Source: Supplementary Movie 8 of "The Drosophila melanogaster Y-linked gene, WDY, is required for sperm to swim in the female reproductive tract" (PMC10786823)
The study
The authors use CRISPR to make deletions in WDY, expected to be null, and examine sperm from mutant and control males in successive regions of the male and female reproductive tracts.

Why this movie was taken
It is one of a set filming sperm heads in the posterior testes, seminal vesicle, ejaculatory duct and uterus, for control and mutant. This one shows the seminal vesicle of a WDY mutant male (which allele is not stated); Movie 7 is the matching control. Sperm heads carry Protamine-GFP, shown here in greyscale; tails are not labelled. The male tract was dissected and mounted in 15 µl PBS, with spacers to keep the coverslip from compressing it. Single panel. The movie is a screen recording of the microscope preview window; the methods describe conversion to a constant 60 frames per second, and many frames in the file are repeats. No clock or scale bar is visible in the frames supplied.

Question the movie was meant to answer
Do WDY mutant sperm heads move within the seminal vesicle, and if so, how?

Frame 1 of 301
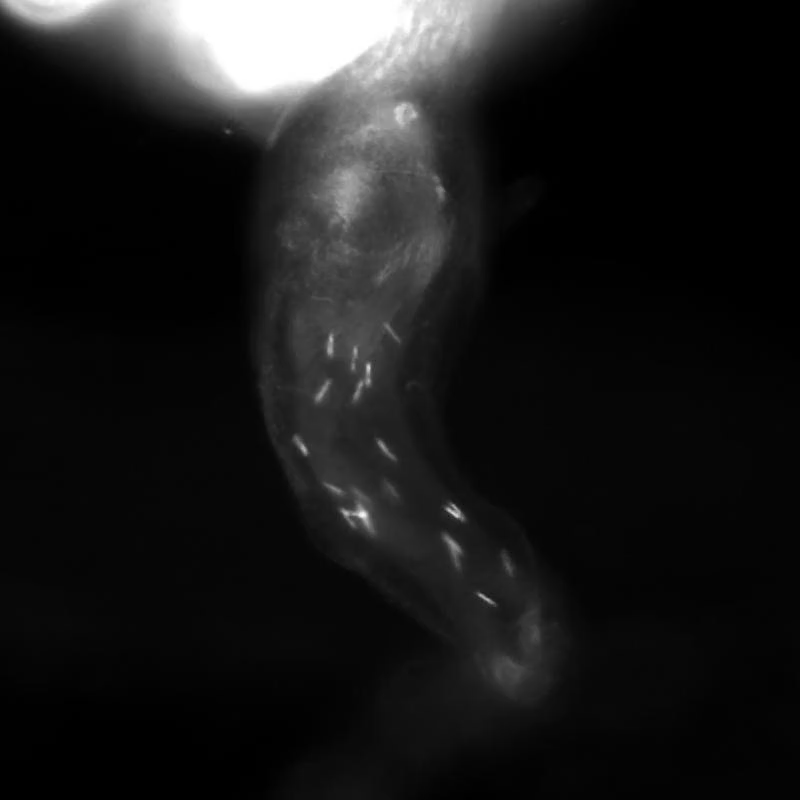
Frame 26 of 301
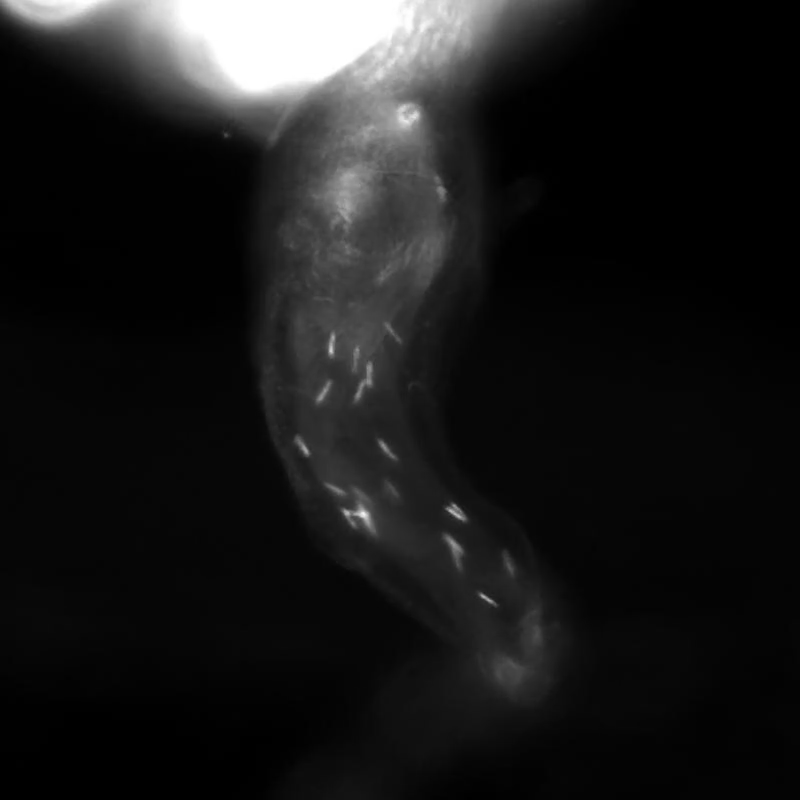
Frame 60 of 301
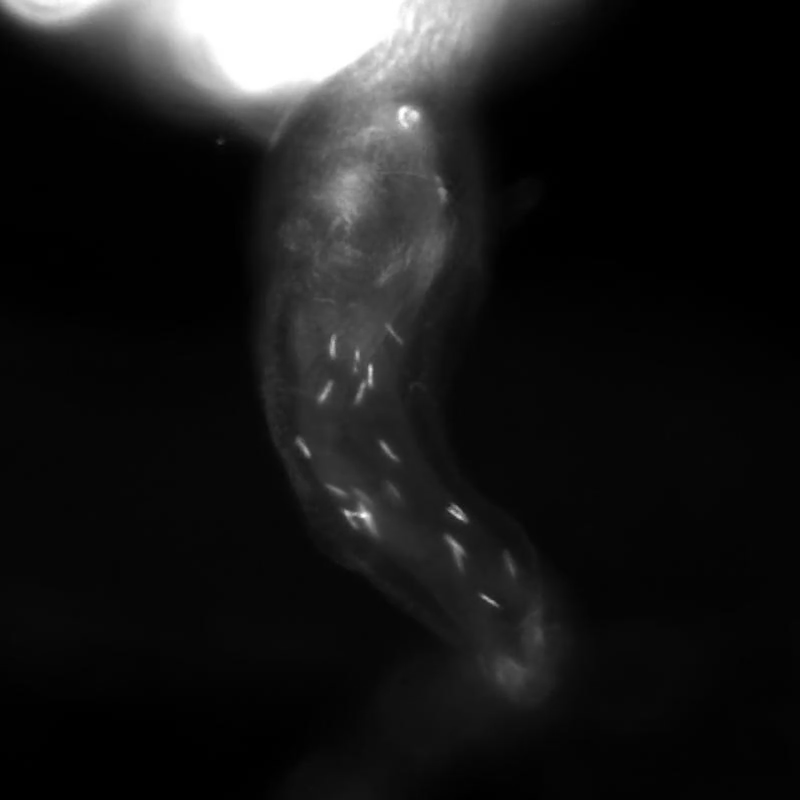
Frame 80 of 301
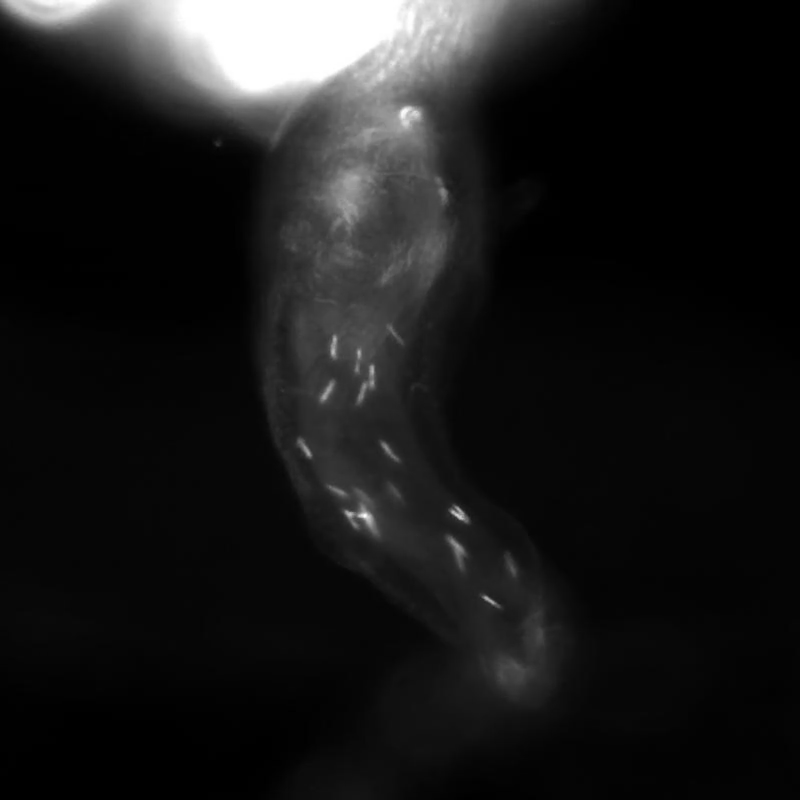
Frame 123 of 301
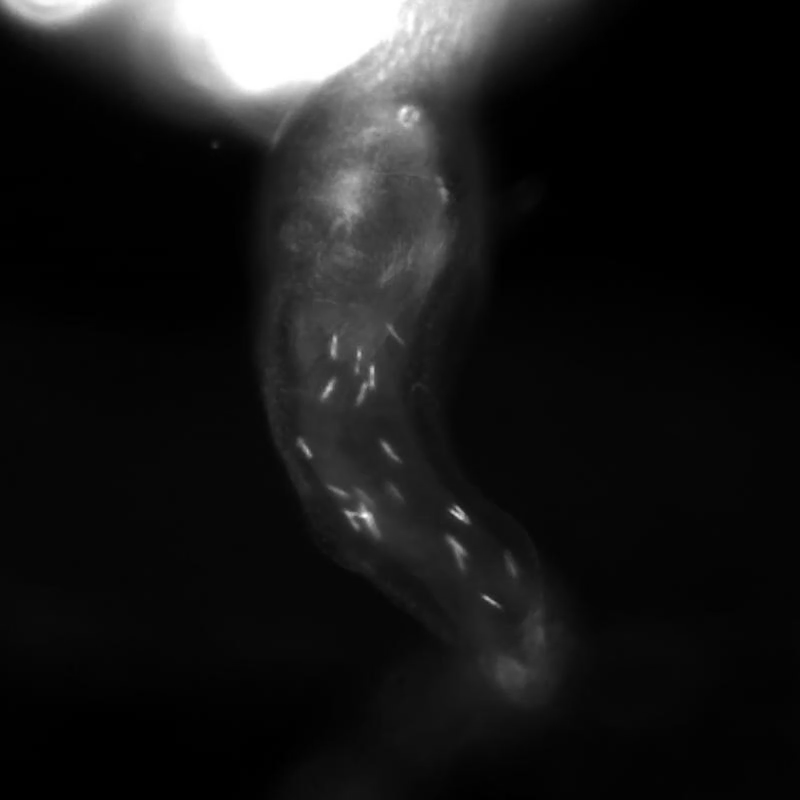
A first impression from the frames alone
The ring near the inlet changes shape repeatedly and is the most active object in the organ. The frames show a ring or C that closes, opens and compacts more than once: a ring early, brighter and more compact around frames 69-77, ring-like again around 120, an open C around 154-180, compact around 204-223, a C around 231-274, and compact again at 300. The adjacent wall moves far less. Its diameter is roughly a head length, so its circumference is too long for one curled head; inference favours a coiled sperm or bundle, a waste-bag-like body or another cell. The position of the gap also seems to change, so it may be turning rather than only tilting. If it is a coiled sperm, it would be the only sign of possible active movement in this vesicle, and it sits at the entrance. Passive tilt or focus change remains possible, and its identity is unknown.

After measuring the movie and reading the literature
A restless ring at the sperm store's entrance
In the sperm store of one mutant fly, one glowing ring near the entrance kept changing shape over five seconds while the six bright sperm-head positions measured kept theirs; it may be a few sperm heads caught in a loop, but what it is and what moves it were not tested.

In flies lacking WDY, few sperm reach the seminal vesicle, and the authors describe their heads there as mostly immobilized while tails keep beating. Movie 8 illustrates this. The first reader picked out an exception: a bright ring just inside the testis end that opens, closes and compacts.

The tests that would identify it, a DNA or tail label, z-stacks and dynein inhibition, cannot be run on these files. What follows rests on one ring in one mutant vesicle.

The shape change is visible. Across about 56 real captures the ring passes from arc plus spot, to closed ring, to compact body, to C. After drift correction its lowest correlation with its own median shape is 0.66, against 0.95-0.99 for 6 of 6 head positions and 0.98 for the bright wall spots. Its capture-to-capture change was the largest of eight points. The gap does not turn steadily, so rotation is unsupported.

Several measurements count against a strong reading. All 4 faint patches tested, including duct wall near the ring, scored 0.66-0.77 in the same shape test; they are low in contrast, but local tissue movement there is not excluded. Ring sharpness correlates at 0.44 with one head. Its fractional change in light is about that of one head, and drifting heads exceed it in raw variance.

My best reading, about even odds, is a knot of a few heads round a loop about 7 um wide, moved by tails. Its light equals about two to five well-focused heads (more against a dim one) and its perimeter about two head lengths. In the mutant testis one bright C deforms over seconds, and in the control testis heads lie along arcs round a dark body. These were judged by eye and are not closed rings. A locally tilting C, a non-sperm body or moving inlet tissue share most of the rest. No matching dynamic ring was found in five other movies, but the single control vesicle is too packed to be a fair test, and my detector fires on ordinary blobs.

The source paper is the nearest known work. Fig. 3f crops the ring out, and Fig. 3fi already plots some mutant vesicles with moving sperm. A few active sperm at the inlet would extend that minority, not overturn the conclusion. What remains new is one unidentified, restless ring; whether sperm stay active in an entry zone is untested.

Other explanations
1. Rigid ring or C tilting or moving through focus locally (about 22%). For: one plane; light changes nearly twofold at the extremes; sharpness correlates 0.44 with one head. Against: bright wall spots about 80 px away keep shape (0.98), and their sharpness runs opposite (-0.44); a separate spot, closed ring and C are not easily one rigid body.
2. Non-sperm body (waste-bag-like body, phagocyte, nucleus or cell outline) jostled by tails (about 18%). For: no identity marker; a dim ring-like outline sits at the control vesicle wall. Against: the mutant ring is as bright as heads; the dim outline looked the same in the 5 sampled frames shown.
3. Inlet tissue or sphincter moving (about 8%). For: authors report organ contractions; duct-wall patch correlation falls to 0.68. Against: the one wall patch tracked over time shifts under 0.7 px, but it is not at the inlet itself.
4. Compression or repeated-frame artefact (about 2%). Keyframes sharpen some steps, but change continues through about 56 captures.
A truly turning ring is rejected as a sub-claim: the gap does not progress.

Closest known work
Nearest: PMC10786823 (source, opened). Same: this vesicle, heads mostly still, some mutant vesicles with moving sperm, mutant heads moving in the testis. Differs: no ring or inlet exception described. Left as new: one dynamic ring at the inlet of one mutant vesicle, unidentified.
PMC9915733 (preprint, opened, passages): same wording, no ring in passages read.
PMC8689351 (opened, passages): live imaging of spermatid coiling at the testis base and release into the vesicle; not a head ring in the vesicle.
PMC11286126 (opened, passages): 'needle-eye' sperm whose nuclei look paired in hybrids; different cause, not a moving ring.
PMC3098850 (opened, passages): sperm-head tracking in the uterus and beat of released vesicle sperm; no ring.
PMC8284685 (abstract only, not opened): sperm elimination in Segregation Distorter males.

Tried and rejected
Steady rotation: no progression of the gap. Beat-locked brightness: no clean peak, and about 11 captures per second would alias or barely sample a 6 Hz beat. Whole-region focus change: bright wall spots do not follow, though one head correlates at 0.44. Single curled head: light and perimeter too large, with widefield haze a caveat. Ring detector: top hits lay on the ring in 8 of 9 sampled Movie 8 frames (missed among listed hits at f300) at 0.72-0.84, but it fired on ordinary blobs up to 0.83 in 4 of 4 other movies tested, so it cannot show absence. 'Most active object in the organ': false by raw variance; true of step-to-step change at 8 points; not separable from faint patches by shape correlation.

